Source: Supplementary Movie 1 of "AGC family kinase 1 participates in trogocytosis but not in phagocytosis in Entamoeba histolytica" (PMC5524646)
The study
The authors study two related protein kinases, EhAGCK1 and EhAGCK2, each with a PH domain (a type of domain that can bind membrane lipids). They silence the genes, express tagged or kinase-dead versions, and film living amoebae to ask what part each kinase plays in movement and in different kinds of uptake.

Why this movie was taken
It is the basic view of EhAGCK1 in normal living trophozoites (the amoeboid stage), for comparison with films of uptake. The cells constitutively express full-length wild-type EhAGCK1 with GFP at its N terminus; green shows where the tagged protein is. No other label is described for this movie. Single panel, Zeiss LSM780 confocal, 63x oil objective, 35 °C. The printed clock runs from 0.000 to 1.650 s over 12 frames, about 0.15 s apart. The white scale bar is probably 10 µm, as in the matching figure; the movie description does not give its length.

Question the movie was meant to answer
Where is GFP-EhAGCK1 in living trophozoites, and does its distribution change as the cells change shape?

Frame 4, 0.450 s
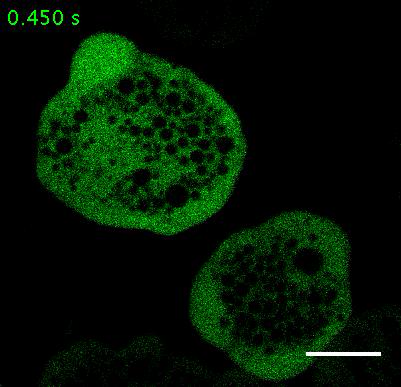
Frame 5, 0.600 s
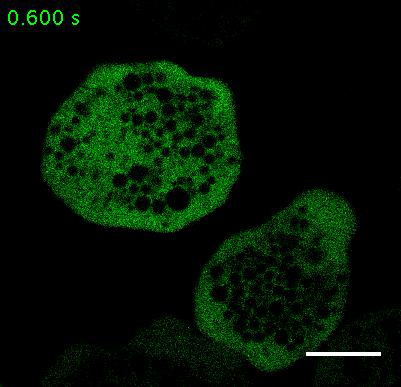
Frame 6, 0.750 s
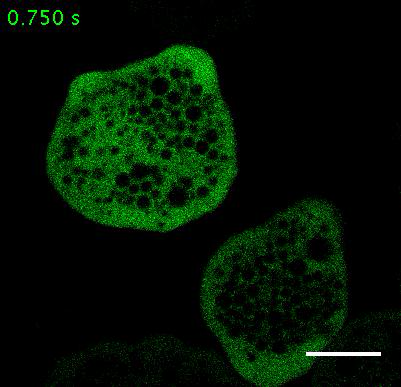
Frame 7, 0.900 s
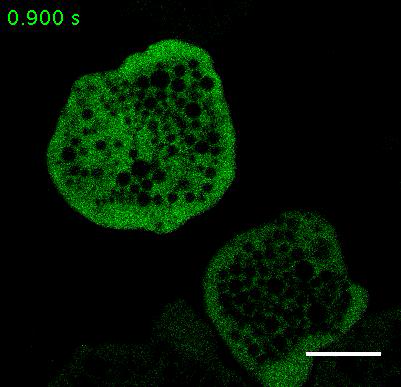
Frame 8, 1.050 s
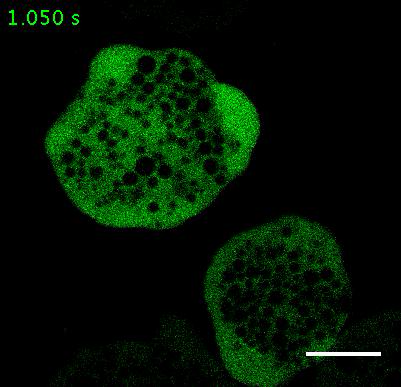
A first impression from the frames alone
Fresh lobes hold more GFP-EhAGCK1 signal than cytoplasm with no visible vacuoles. Seen: new lobes are evenly brighter through their depth than the vacuole-poor centre of the same cell, with an abrupt step at the lobe's inner edge and no line at the membrane. Visible vacuole exclusion therefore does not explain the contrast. Established: blebs first fill with cytosol and can exclude large organelles. Inference: the lobe may lack fine volume-excluding material (small vesicles, glycogen, polysomes), it may be thicker through the optical section, or the kinase may be briefly retained there. Retention without membrane docking would be a new way to place this PH-domain kinase in protrusions.

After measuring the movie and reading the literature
Bright amoeba lobes, cause not yet tested
In 3 of 4 films of the tagged kinase, lobes pushed out by the amoeba are clearly brighter than vacuole-poor cytoplasm of the same cell, but no film carries a volume marker, so crowding-out of organelles and true retention of the kinase cannot be told apart.

The cause of the bright lobes is untested: no film has an inert volume marker, free GFP, a mutant or a z-stack. What can be seen is this. When the upper trophozoite of Movie 1 pushes out a lobe, the lobe fills with clear cytoplasm that is brighter in GFP-EhAGCK1 than vacuole-poor cytoplasm of the same cell. This occurs in 11 of 12 frames and is absent in frame 5. The named lobes read 1.48-1.59 by segmentation and 1.39-1.62 by hand-placed discs. There is no peak at the membrane. The background is clipped, but plausible offsets leave at least 1.38. The inner edge takes 1.2-2 um and crosses vacuoles, so it is less abrupt than described.

Across the AGCK1 films, 3 of 4 movies show it clearly. Movie 2 is weak at 1.01-1.23. Of five cells, three are clear, one has a poor reference and one is weak.

Visible vacuoles alone do not account for it. Interior signal rises away from vacuoles but stops at 0.73 of lobe level, and vacuole-free rim outside lobes is only 1.02-1.13 times centre. The interior has about five times the fine texture of lobes, which fits small dark material, though missed vacuole edges may contribute.

The AGCK2 films split. One lobe in one cell of Movie 7 reads 1.24-1.76 against body at matched distance from the bright cup, but it borders that cup and may hold AGCK2 for its own reasons. In Movie 3 the top cell is nearly flat, 0.95-1.13. So AGCK2 neither proves nor removes a volume explanation. New and already occupied lobe area differ little, giving no sign of a brief binding phase; the printed clock is itself doubtful.

The source paper already reports and plots the enrichment in these lobes (Fig. 4b-d). What remains is the correction for vacuoles and the depth profile. PMC9122207 reports that free GFP does not accumulate in E. histolytica pseudopods while GFP-EhPTEN1 is about 1.5-fold higher. This speaks against pure volume, although it is normalised differently.

Organelle exclusion is my first choice at about 55%, with diffuse retention about 22% and thickness or focus about 15%. Retention as a new mode of placing this kinase is a hypothesis. A co-expressed inert red protein imaged in the same lobes would decide.

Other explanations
(1) Diffuse retention of the kinase without membrane docking, about 22%. For: contrast beyond visible vacuoles; near-centre rim; AGCK2 Movie 3 lobes nearly flat; free GFP reported flat. Against: one AGCK2 lobe as bright; Movie 2 weak for AGCK1; little freshness dependence. Mobility unmeasured.
(2) Thickness or focus as main cause, about 15%. For: single plane, changing total signal. Against: cores of large vacuoles read about 2-5 grey levels in the upper cell of Movie 1, so large objects are sectioned well; small ones are untested.
(3) Display offset or gamma as main cause, under 5%: plausible offsets leave 1.38 or more; gamma not excluded.
(4) Membrane recruitment blurred inward, under 3%: no edge peak, although sharp lines are resolved in AGCK2 cups.

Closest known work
Nearest: PMC5524646 (source; passages and Fig. 4 opened): same lobes, same enrichment. What is left is only the vacuole-corrected ratio and the depth profile. PMC9122207 (passages opened): GFP-EhPTEN1, cytosolic, about 1.5-fold in pseudopods versus free GFP, free GFP reported not to accumulate; same kind of diffuse enrichment, different protein and normalised to whole cell. PMC11642994 (opened by keyword, one passage), PMC11560011 (opened by keyword) and PMC7817837 (abstract a check, one passage; expanding blebs have more disordered cytoplasm than retracting ones): no test of this kinase in lobes in what was returned. PMC13083957 (search abstract only, a check, not opened): proteins compartmentalised in expanding blebs, a lead only.

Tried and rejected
Membrane docking: no peak. Saturation and clipping: insufficient. Gamma from mean-variance: confounded by texture, undecided. Freshness: small effect. Not used from a check because the disc or reference was wrong: Movie 1 lower cell f3 (0.63) and f10 (0.71), Movie 6 right cell f4 (0.91, reference taken partly from the other cell), Movie 7 f5 (2.78, reference leaked into a dim neighbour), Movie 3 last disc (0.88), and Movie 3 top-cell discs (1.29-1.37, reference spans other cells). Movies 7 and 3 were remeasured in a check. Searches for an Entamoeba volume-marker test found none.

